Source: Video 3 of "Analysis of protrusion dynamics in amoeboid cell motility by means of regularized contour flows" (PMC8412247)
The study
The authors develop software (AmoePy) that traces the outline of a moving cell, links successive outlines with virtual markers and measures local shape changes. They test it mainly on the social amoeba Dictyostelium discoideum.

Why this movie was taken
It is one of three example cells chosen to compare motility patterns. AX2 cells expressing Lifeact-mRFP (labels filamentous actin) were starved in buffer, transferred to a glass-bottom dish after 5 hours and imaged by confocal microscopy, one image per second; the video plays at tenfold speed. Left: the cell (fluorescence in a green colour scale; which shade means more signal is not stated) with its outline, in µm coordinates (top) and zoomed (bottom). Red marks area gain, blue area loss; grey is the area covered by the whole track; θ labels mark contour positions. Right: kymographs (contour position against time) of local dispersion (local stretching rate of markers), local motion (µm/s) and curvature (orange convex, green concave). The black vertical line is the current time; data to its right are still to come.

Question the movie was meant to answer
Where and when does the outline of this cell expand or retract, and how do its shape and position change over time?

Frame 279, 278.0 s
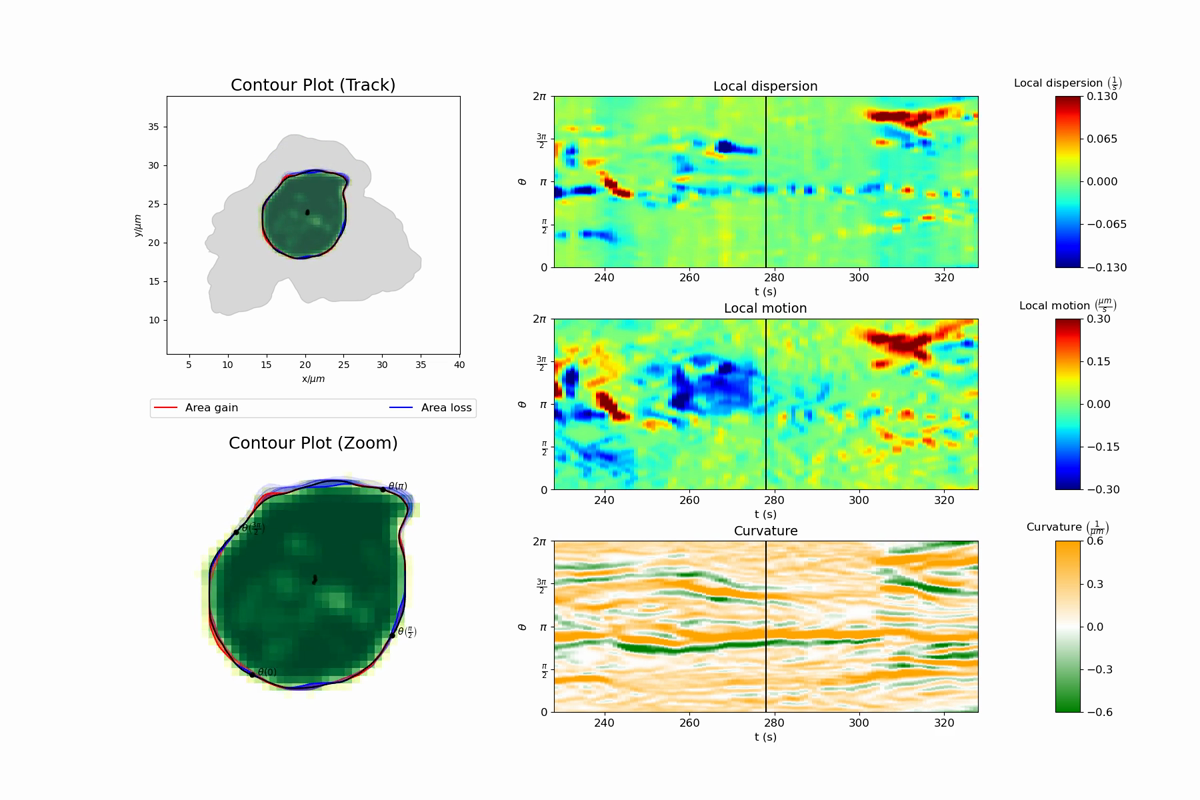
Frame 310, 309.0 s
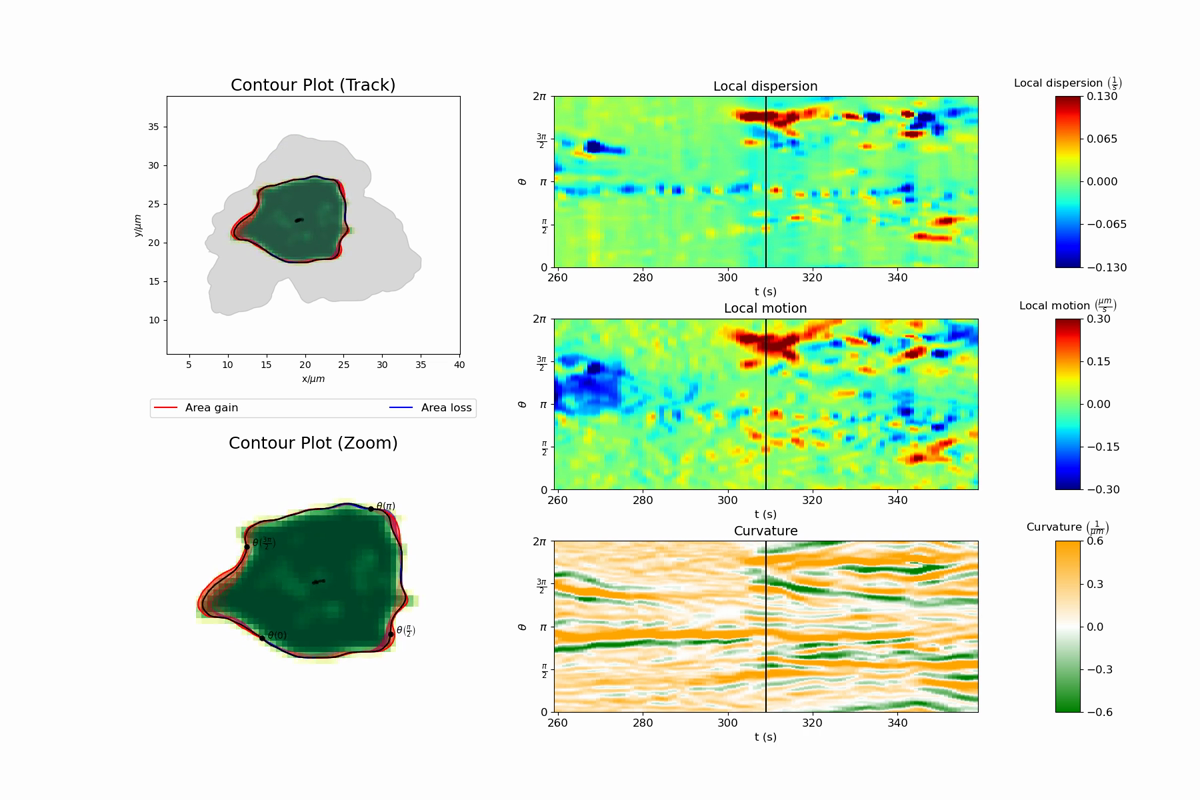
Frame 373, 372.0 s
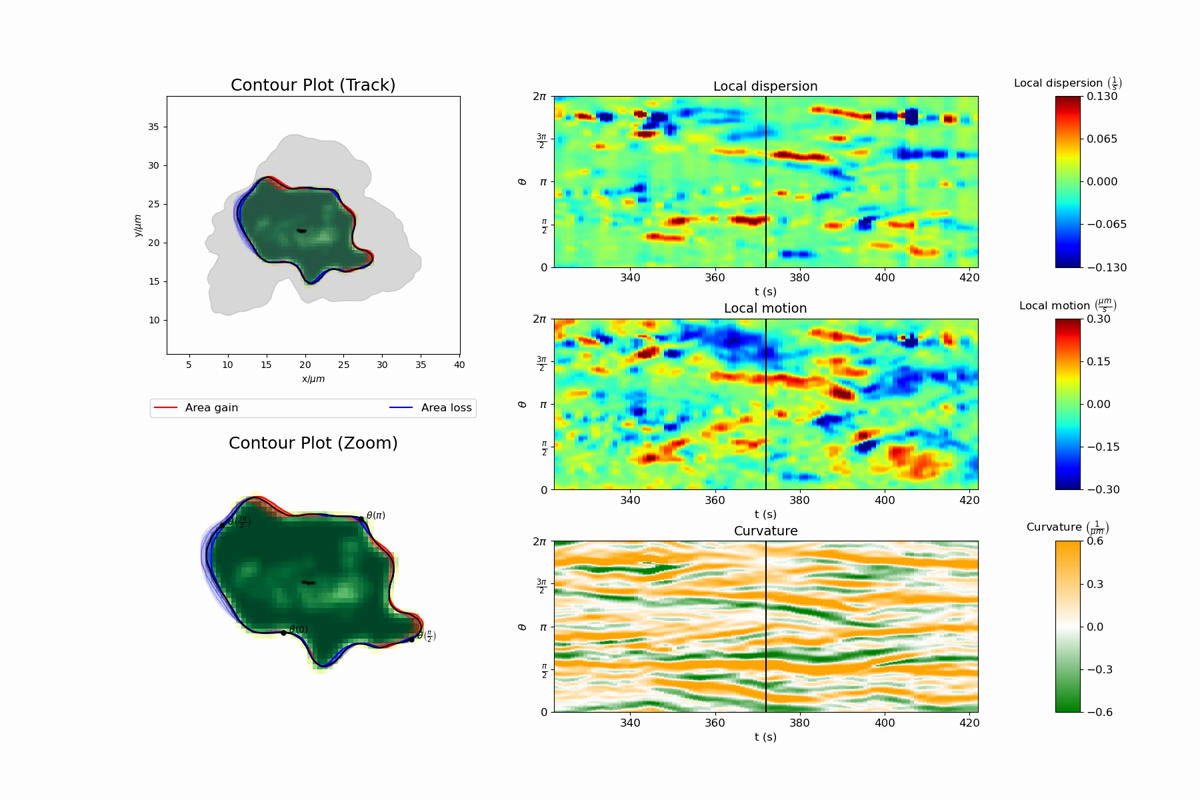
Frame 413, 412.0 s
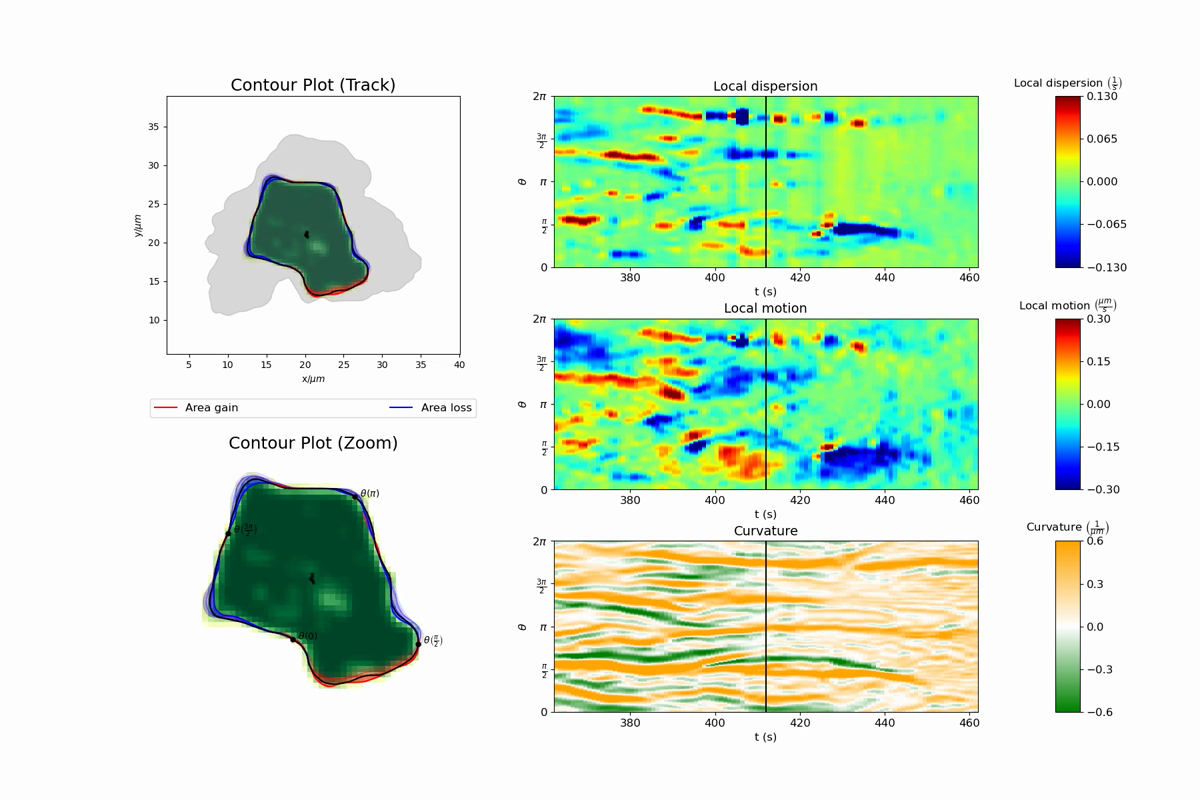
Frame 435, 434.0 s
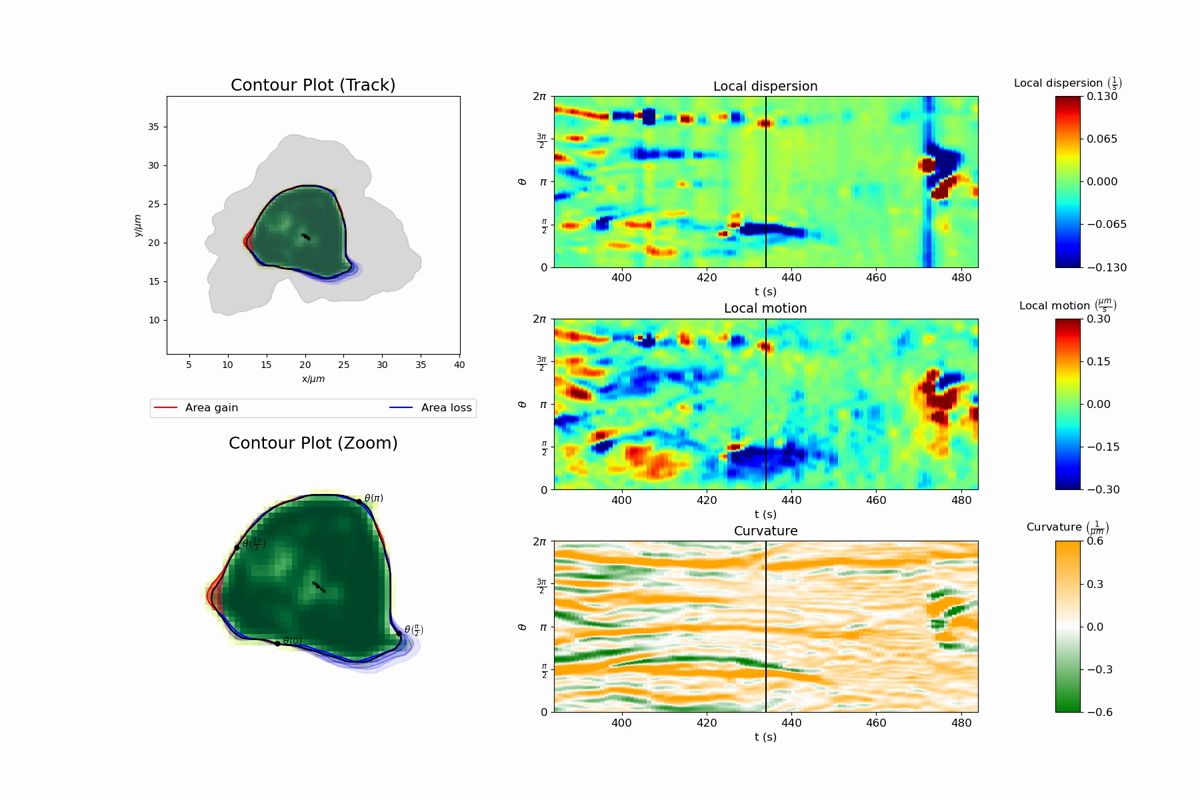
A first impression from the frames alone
Two episodes of complete front loss and rounding, about 170 s apart, each followed by about 20 s without a front and then abrupt repolarisation. Seen: all fronts withdraw, the outline becomes nearly round (about 278-300 s and 450-468 s), and one localised protrusion then breaks symmetry. In between, the cell nearly always has several competing corners. The second state is smaller (about 77 against 100 µm²) and still shrinking. Established: Dictyostelium rounds up after cAMP stimulation, and starved cells can release cAMP in pulses. Inference: this could be a whole-cell reset of an excitable network, a response to cAMP from neighbours outside the field, or episodic loss of adhesion. Two episodes cannot establish a period.

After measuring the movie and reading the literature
An amoeba twice pulls in and rounds up
One nearly stationary starved amoeba twice shrank its visible outline (by about 35% and 53%) into a compact shape and then put out new extensions, but the paper's longer plot of what appears to be the same cell shows no third rounding, so there is no evidence for a clock and the cause is untested.

What cannot be tested comes first: there is no adhesion signal, z-stack, signalling reporter or view of neighbours, so the cause of the rounding is unknown, and the count is two events in one cell.

A starved Dictyostelium cell that hardly travels usually holds several competing corners. In this movie it twice gives most of them up. I segmented its outline through the track (masks checked). Area fell from 147 µm² at 248 s to about 95 µm² near 290-296 s (35%), and again from 155 µm² at 410 s to about 74 µm² near 466 s (53%). Circularity, usually 0.55-0.80, reached 0.97 both times. The minima lie about 170-176 s apart.

The reader's details need changing. In the first episode a corner with a concave flank persists at upper right; only one of the two states is truly round. The gaps without expanding features last roughly 53 and 34 s in the authors' own count, not 20 s. After the first, one leftward protrusion grows and area returns to 148 µm² by 320 s. After the second, a top protrusion appears and is withdrawn while another takes over at upper right, and area reaches only 101 µm² by the end. The second state dims strongly inside; the compact phase of the first does not, apart from a small bump at its onset. The display is clipped, so this is qualitative, but it suggests that the optical section changed in the second episode. The blob first drawn on a hair-thin stalk at 472 s fits a protrusion partly outside the section.

The decisive test is in the paper. S14 Fig page 22 shows what appears to be this same cell to about 1000 s. From about 510 s onward concave bands never vanish: no third rounding. Later front-quiet gaps are unevenly spaced and not accompanied by rounding. A regular reset is not supported. None of two other movies and none of six other stationary cells viewed in S14 Fig shows an obvious equivalent, though movie segmentation is imperfect and the figure reading is by eye.

My preferred explanation, at about even odds, is irregular withdrawal of fronts with a changed section in the second episode. Isolated cAMP stimuli remain possible: cringing with recovery in 2-3 minutes is known, though reported rhythms are 5-6 minutes. Periodic whole-cell spreading and contraction is known but reaches the whole perimeter at once. The paper plots the gaps in Fig 6 and S14 Fig; I found no comment on them. S11 and S12 Figs were not opened. This is a modest case of familiar behaviour.

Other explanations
Response to cAMP from neighbours or self ('cringe'), about 30%. For: cells starved about 5 h; PMC3547869 states that cAMP causes cringing, then spreading, with recovery in roughly 2-3 min. Against: periods quoted there are 5-6 min in dark field and 6 min in TIRF, not 170 s; no third rounding in the following 500 s. Isolated irregular stimuli cannot be excluded.
Focus drift or stage shift as the sole cause, about 10%. For: dimming in episode 2, small bump at 254 s. Against: retraction is localised before rounding (top edge 256-270 s, lower right 426-441 s), and the compact phase of episode 1 does not dim. For episode 2 alone focus remains a serious contributor.
Regular intrinsic whole-cell oscillation, about 5%. For: PMC8666840 describes oscillatory cells that spread and contract. Against: no recurrence; there the wave reaches the whole perimeter at once, here recovery is by local protrusions.
Segmentation artefact, about 5%. Against: fluorescence and drawn contour agree in the round frames. The stalk at 472 s alone looks drawn by the contour fit.

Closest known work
Nearest: PMC3547869 (opened): starved Dictyostelium alternate between larger and smaller areas close to the surface, with a 6 min TIRF period at 5 h starvation; circularity oscillates weakly at the same frequency, mean area shows no clear oscillation; cites cAMP cringing with recovery in 2-3 min. Same: starved cells cycling between spread and less attached states. Different: population-level and periodic; here one cell, two irregular events, no contact measurement. Left as new: only the single-cell outline time course of two unequal, non-recurring compactions.
PMC8666840 (opened): oscillatory Dictyostelium cells spreading and contracting with basal actin waves. Same: large area cycles. Different: all-round expansion, oscillatory; here local fronts and no sustained rhythm.
PMC2581918 (abstract opening only): shape patterns in spontaneously migrating vegetative and starved cells; rounding episodes not checked.
PMC7465517 (abstract opening only): symmetry breaking and ordering of pseudopods; rounding not checked.

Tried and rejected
Measurements against the reading: no third rounding by about 1000 s; two later front-quiet intervals without rounding; a persistent corner in episode 1; dimming in episode 2 and a small bump at 254 s; 0 of 2 other movies and 0 of 6 other plotted cells.
Technical: a first contour threshold failed and a full-length run returned nothing; replaced by a watershed checked on 12 frames. Segmentation of the other movies stays imperfect after a fix.
Literature: no report of spontaneous irregular rounding in unstimulated starved cells among the titles and openings returned; a limited search.

